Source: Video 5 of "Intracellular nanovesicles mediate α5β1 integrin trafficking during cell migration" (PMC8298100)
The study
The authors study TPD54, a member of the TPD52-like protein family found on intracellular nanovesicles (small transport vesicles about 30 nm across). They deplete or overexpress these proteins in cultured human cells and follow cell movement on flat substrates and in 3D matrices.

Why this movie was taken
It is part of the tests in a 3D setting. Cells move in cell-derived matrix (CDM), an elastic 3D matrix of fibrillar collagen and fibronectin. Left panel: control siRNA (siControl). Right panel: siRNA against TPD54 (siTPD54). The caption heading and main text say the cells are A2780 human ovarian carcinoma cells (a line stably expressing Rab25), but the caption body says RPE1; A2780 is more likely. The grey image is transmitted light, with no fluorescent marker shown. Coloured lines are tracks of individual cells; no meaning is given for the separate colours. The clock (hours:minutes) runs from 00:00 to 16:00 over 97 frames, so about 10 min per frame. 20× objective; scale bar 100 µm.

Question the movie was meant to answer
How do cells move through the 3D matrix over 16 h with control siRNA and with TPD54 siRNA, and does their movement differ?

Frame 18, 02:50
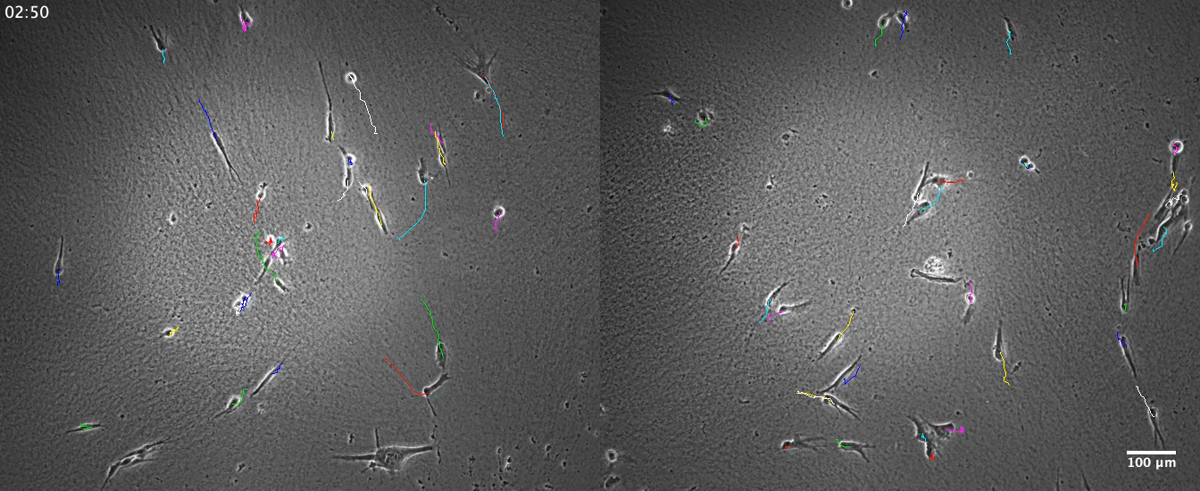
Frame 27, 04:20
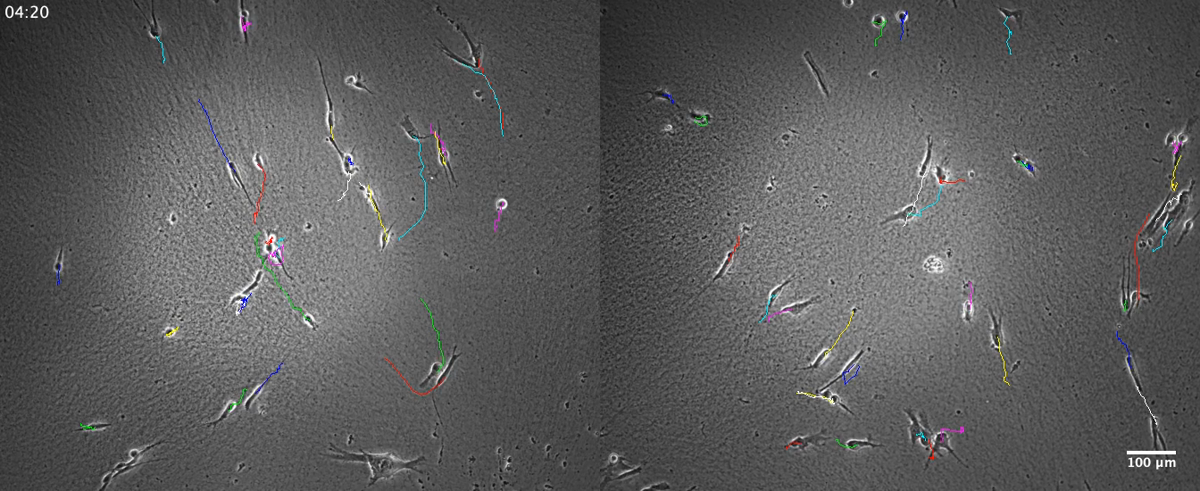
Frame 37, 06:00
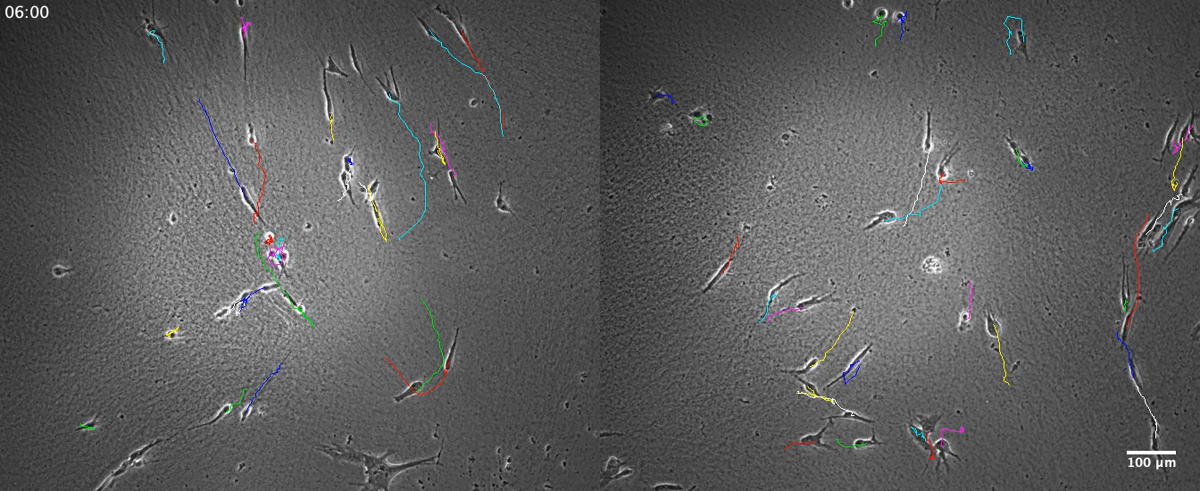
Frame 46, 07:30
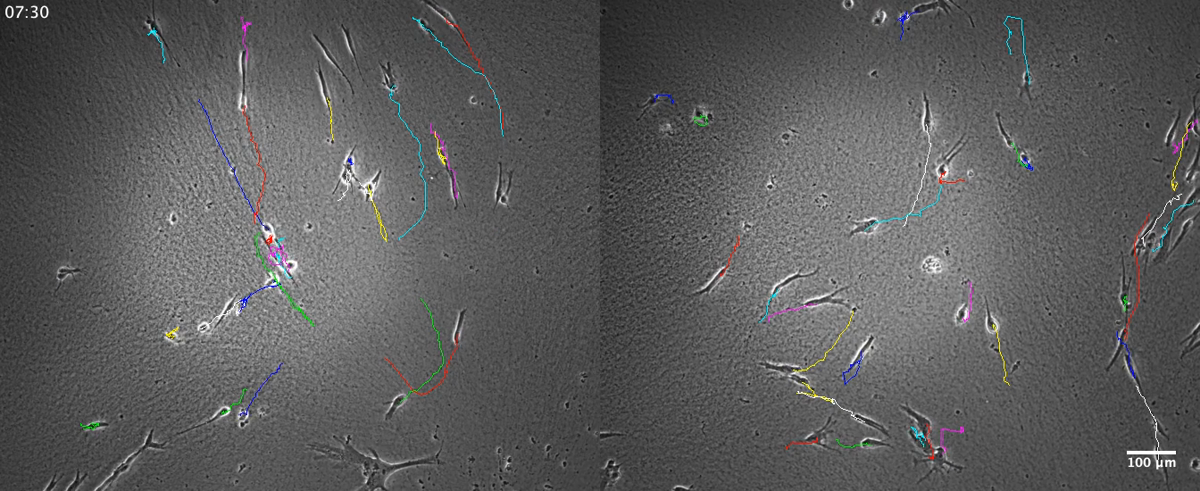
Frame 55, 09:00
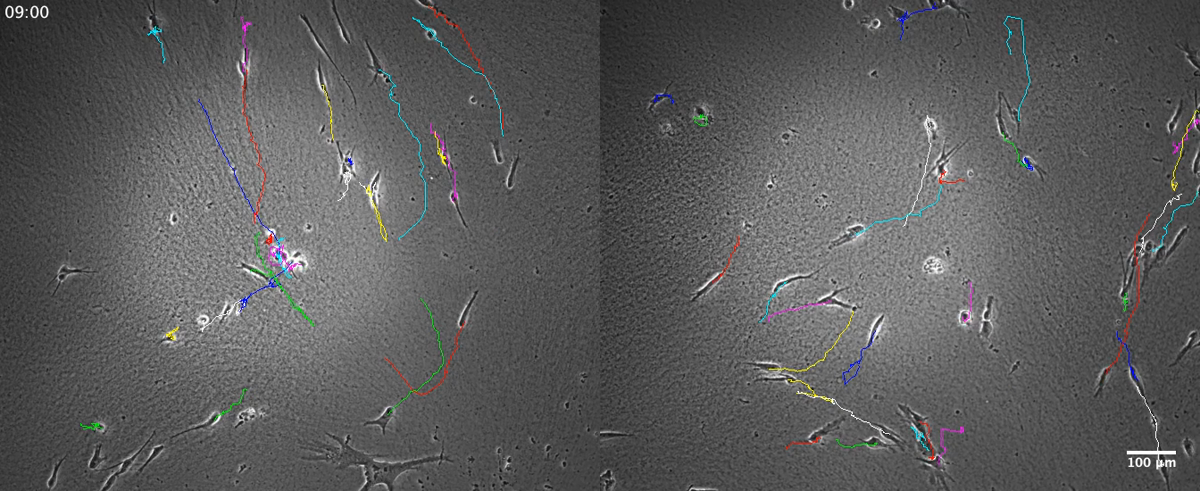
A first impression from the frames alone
The control cluster works as a hub with nearly straight, radiating routes. Frames: over 16 h cells enter and leave the same small cluster along several nearly straight paths that give the track map a star shape. Entries and exits alternate and individual cells do not stay. Known: groups of contractile cells can pull collagen into radial bundles, and aligned fibres guide migration. Inference: the cluster may have built an aster of aligned matrix that sends cells in and out along spokes. This would explain convergence and dispersal without attraction or repulsion by a soluble cue. Any cluster from which cells disperse will also give some radial pattern.

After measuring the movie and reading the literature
Star of cell paths, no growing fibre star
In one control field cancer cells meet at and leave a small clump along nearly straight lines, but no star of matrix fibres could be seen growing around the clump, and only six of nine path segments follow the matrix grain visible at the start.

Limits first. There is one cluster in one control field. Fibres at the cluster cannot be seen, and nothing in the movie tests cause.

What is seen: a clump of about five or six cells is present at the start, and over 16 hours the tracks round it form a lopsided star. Two cells enter, in frames 20-49; most exits come after frame 51. One cell goes out, retraces its line and leaves another way, though its identity is uncertain where it touches a neighbour. Nine hand-drawn legs are very straight (mean 0.99, against 0.86 for six other tracks). At least three cells stay for 11 hours or more, entries and exits do not clearly alternate, and 60 of 75 line pieces lie between 30 and 105 degrees, so two of the reader's details fail and the star is uneven.

Did the clump build an aster? On a common mask, radial order of the matrix texture did not change between start and end, at the hub or at other centres. An apparent fall in earlier tests came from different masks. Planted streaks of moderate strength were detected, weak ones hardly, and the inner 60 pixels are masked. So a growing moderate aster beyond that is not seen; a weak, older or very local one is not excluded.

Did a grain present before filming guide the cells? Only in part. Six of nine hub legs (north, north-west, south-east) follow the texture of the first two frames, but the three south-west/north-east legs run across it, and own texture beats the other panel's in only five of nine. The texture is also partly optical, since both panels resemble each other. In favour, the cell that enters from the north-west already lay along its line 330 um away at frame 1, and 13 elongated cells match local texture then (p=0.02), although the 11 in the siTPD54 panel do not clearly do so (p=0.17).

The matrix shifts by about a micrometre. The inward median at the hub reaches about 1.7 um late, equalled at 2% of other centres, but a fuller fit shows contraction that does not grow steadily and late shear that exceeds it. A weak pull remains possible.

The most economical reading, about 0.55, is straight-moving cells dispersing from and passing through a clump, with guidance likely for some legs. Path priming by earlier cells is a live rival. The only plot of this assay in the paper is speed. Path retracing and radial collagen round tumour clusters are known. Labelled matrix, more fields and myosin inhibition would decide.

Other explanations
1) Cluster-built aster of aligned matrix, about 0.1. Seen against: on one common mask radial texture order does not change (-0.02 to -0.02 at 25-120 px; 0.36 to 0.33 at 60-150 px; other centres' change -0.01 +/- 0.09 and 0.07). Planted streaks of 0.5-1 SD were detected, 0.25 SD hardly, so a weak or pre-existing aster, or one within 60 px, is not excluded. Seen for: inward median 0.43 px at f61-66 and 0.83 px (about 1.7 um) at f90-97; other centres about 0 +/- 0.25 and 0.34; 8% and 2% as large. Mixed: linear fit gives contraction 0.22, 0.21, 0.36, 0.10 px, equalled at 3, 9, 5 and 13% of other centres, with shear 0.17, 0.39, 0.34, 0.52 px; one sector moves outward (-0.96 px, 6 windows) while most move inward.
2) Paths primed by earlier cells (footprints, fibroblast tracks), about 0.15. For: green retraces its line; cyan leaves near blue's entry line (2 cases); could also explain the 3 legs that cross the texture. Against: a shared fibre would look the same. Untested.
3) Soluble attraction then repulsion, about 0.1. For: entries precede exits. Nothing here tests it.
4) Texture agreement mostly optical, about 0.4 for the guidance evidence (a caveat that can hold with any of 1-3); it does not affect track geometry.

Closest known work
Nearest opened: PMC8257581 (passages): cells run persistently within visited paths, reverse and retrace, through footprints; MDCK on 1D/2D micropatterns, no matrix fibres or cluster. PMC4497681 (passages): radial collagen around tumour clusters, traction reorients collagen, orientation guides migration; fibres imaged there, none here. PMC3507630 (passages): A2780-Rab25 on CDM extend long pseudopods in the direction of migration and slow on CLIC3 loss; no clusters. PMC10431708 (passages): fibroblast tracks steer cancer cells. Abstracts only: PMC5394287 and PMC6481732 (contact guidance), PMC4791242 and PMC7192581 (spheroids pull collagen), PMC6478854 (contracting fibroblasts draw macrophages). Left as new: only this one example of shared in-and-out lines at a cluster of these cells on CDM.

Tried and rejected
A check failed (missing module). First-appearance track map unusable (chroma subsampling). My first reading that radial texture falls (0.43 to 0.28; 0.28 to -0.08; 0.17 to -0.25 at 30-100 px) was dropped: the masks differed (36,930 v 22,159 px), and on one common mask there is no change. The pooled 'tracks follow texture' score of 0.86 covers only 69 pieces with coherence >0.25; all 252 give 0.49, the other panel's texture 0.41; pieces are not independent, so no p value. Frame-1 cells v direction to the cluster: -0.002. Early displacement tests: control inward 0.45 +/- 0.22 px and siTPD54 -0.29 +/- 0.10 at 50-100 px; whole-pixel test 0.2-0.6 px at most radii and epochs with no clear growth; sub-pixel maps followed. Planted pulls were recovered in order, though below their peak. siTPD54 tracks v own texture: 0.36 overall, 0.62 for 25 pieces, -0.83 for one; siRNA effect on guidance not pursued with one field each. siTPD54 tracks were not hand-digitised.

